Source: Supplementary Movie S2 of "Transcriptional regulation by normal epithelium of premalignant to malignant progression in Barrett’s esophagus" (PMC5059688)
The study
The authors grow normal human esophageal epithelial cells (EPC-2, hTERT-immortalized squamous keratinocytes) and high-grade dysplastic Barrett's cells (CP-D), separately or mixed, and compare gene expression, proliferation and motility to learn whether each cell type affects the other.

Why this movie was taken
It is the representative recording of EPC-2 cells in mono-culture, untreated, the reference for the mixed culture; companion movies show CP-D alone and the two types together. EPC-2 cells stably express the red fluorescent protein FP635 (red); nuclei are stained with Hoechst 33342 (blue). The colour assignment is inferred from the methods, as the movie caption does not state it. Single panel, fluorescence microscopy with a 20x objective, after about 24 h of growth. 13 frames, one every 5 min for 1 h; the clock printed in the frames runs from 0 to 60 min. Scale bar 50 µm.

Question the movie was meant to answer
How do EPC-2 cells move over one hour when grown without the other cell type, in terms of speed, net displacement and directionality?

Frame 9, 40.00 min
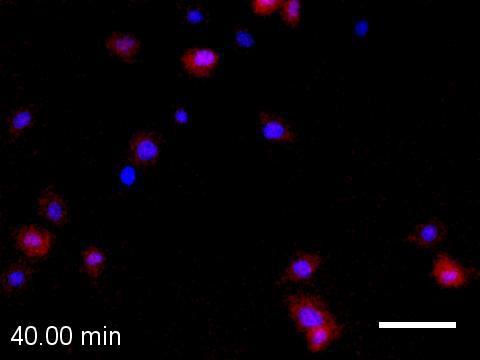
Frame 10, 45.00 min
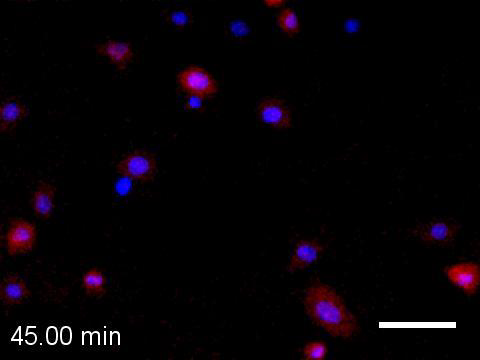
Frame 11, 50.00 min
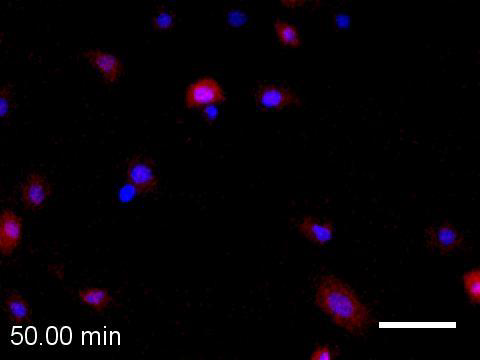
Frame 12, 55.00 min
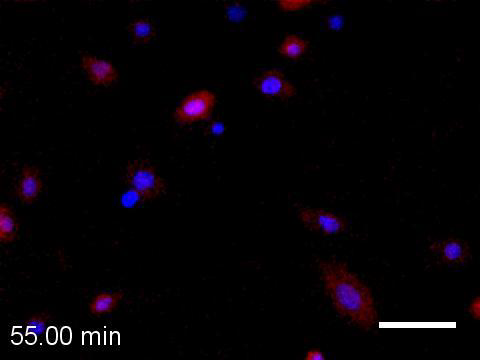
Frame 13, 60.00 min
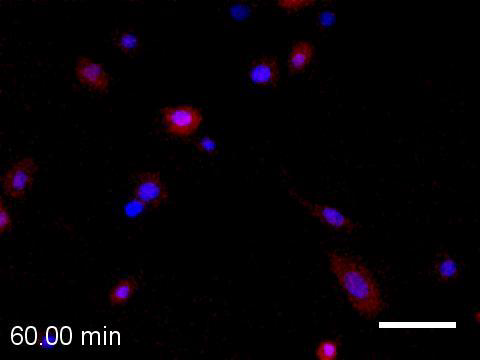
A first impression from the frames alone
The coupled pair translates without rotating, and the compact cell rides at the leading flank. Seen in frames: from 45 to 60 min the line joining the two nuclei keeps nearly the same length (about 15 µm) and the same orientation, while both advance together in three steps. The compact nucleus lies on the forward flank, not behind. A load tethered at one point and dragged would be expected to swing toward the rear. Inference: the compact cell may sit on or in the spread lamella of the central cell as cargo, be held over a broad contact, or be under early engulfment. Epithelial cells are known to take up dying neighbours. The notes propose dragging; this geometry makes simple towing less likely. Active crawling in step remains possible.

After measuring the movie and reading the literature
Moving cell appears to carry a still neighbour
In one of four cell-cell contacts in this movie, a crawling esophageal cell ran into a neighbour that had been still for about 20 minutes, and for the last 15 minutes their nuclei moved together at a nearly fixed distance and angle, with the neighbour on the front side; whether it was carried or crawled is untested.

Three things cannot be tested in this movie: whether the two cells are attached, whether the neighbour is passive, and whether it is alive. There is no membrane or phase image, z-stack or viability dye, and the record ends during contact. What follows is one event among four nucleus-to-nucleus contacts.

The event is real. A crawling EPC-2 cell meets a neighbour with a bright Hoechst nucleus and no visible red, still to within 0.45 µm per step from 15 to 35 min. From 45 to 60 min their nuclei stay 16.1 to 14.5 µm apart and the joining line turns about 4.5 degrees, robust to threshold, while they advance 16-18 µm. Steps agree to 1 µm, the closest match among 1420 windows, most of which are pairs not touching. The neighbour sits 54-60 degrees off the heading, on the front flank.

The first displacement fits a push within 2.2-2.7 µm. Later movement does not: push and free-tether models miss by 14-16 µm, as badly as assuming no movement. Adhesive carriage is therefore my preferred inference (55%). These models use nuclear centres, since cell edges are not visible.

Several measurements weaken the first reader's cargo or engulfment account. The neighbour's nucleus turns about 30 degrees during joint travel, so it is not rigidly held; it had turned earlier too. It is the fifth largest of 18 tracked nuclei, not shrunken. The one other full-length track with as little red migrates, so low red does not mean death. No red appears on its outer side, though a thin lamella could be missed. A living doublet, with the neighbour roused by contact, remains close behind (35%).

Among the other three contacts, one lasts a single frame and one re-orients and parts. The third, at the bottom edge, also travels together, but its line swings from near 0 to 64 degrees before separating. Joint travel thus occurs in two of four contacts; only the fixed angle is particular to this one. The other movies show no repeat (0 of 2), but neither offers a comparable EPC-2 contact.

The paper's text, Figures 4-7, Table 1 and Figure S3 show population measures only. Pairs migrating together after collision are known, as is adhesive carriage by Dictyostelium. What remains new is one instance of an unusual geometry, of modest interest.

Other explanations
(a) Contact stimulates the neighbour and both crawl as a living doublet, about 35%. For: large, smooth, unshrunken nucleus; the nucleus turns independently; lack of red is no sign of death, since the only other full-length track with mean red under 10 (1 of 1) migrates at 5.5 µm per step. Against: positions match within 1 µm per step, and it was the slowest of 18 tracks.
(b) Early engulfment, or cargo on or in the lamella, about 7%. For: separation falls 16.1 to 14.5 µm. Against: ring red on the outer side 1.3-2.6, same as 1.4-2.6 before contact; no shrinking. Background was 0.2-0.5 then, and a thin lamella could be missed.
(c) Towing on a free single-point tether, about 2%: predicted -174 degrees at frame 13, observed 130. A stiff joint is not excluded.
(d) Chance, drift or tracking error, about 1%.

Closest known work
PMC5161303 (opened in passages) is nearest: collision outcomes are reversal, sticking in a non-motile pair, walk-past, and chaining into a jointly migrating pair; it cites NRK-52E epithelial cell trains. Same: collision followed by joint migration. Different: one-dimensional stripes and two motile cells. PMC6364505 (opened in passages): Dictyostelium cells picked up particles in 24 of 44 contacts (55%) by unspecific adhesion. Same: contact, adhesion, carriage. Different: amoeba and beads; cargo position not found in the passages read. PMC3773336 and PMC4552721 (abstracts only): collision assays, cadherins and staying in contact. PMC4728319, PMC11390485, PMC13522565 (abstracts only): epithelial clearance of dying cells, relevant to rival (b). Left as new: only the geometry, a previously still neighbour kept on the front flank at fixed angle, in one event.

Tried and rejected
Other contacts as visible counter-cases: a one-frame contact in frame 4 at (228,160); a small cell passing a bright cell, line -82 to -115 degrees in one step, then apart; and a bottom-edge pair that travels together over about frames 4-9 while its line turns from near 0 to 64 degrees, then separates by frame 10. This last shows joint travel is not unique, and that swinging is detectable; its tracks swap identity and segmentation merged it at frame 7, so I use positions only. Free tether and frictionless push from frames 9 and 10, three contact distances: all fail by frame 13. Red envelope around the neighbour: not found, while the partner's cytoplasm gives 16-49 in the same test. Threshold and split errors in the line angle: at most 2 degrees. Stage drift: unlikely, not independently excluded.

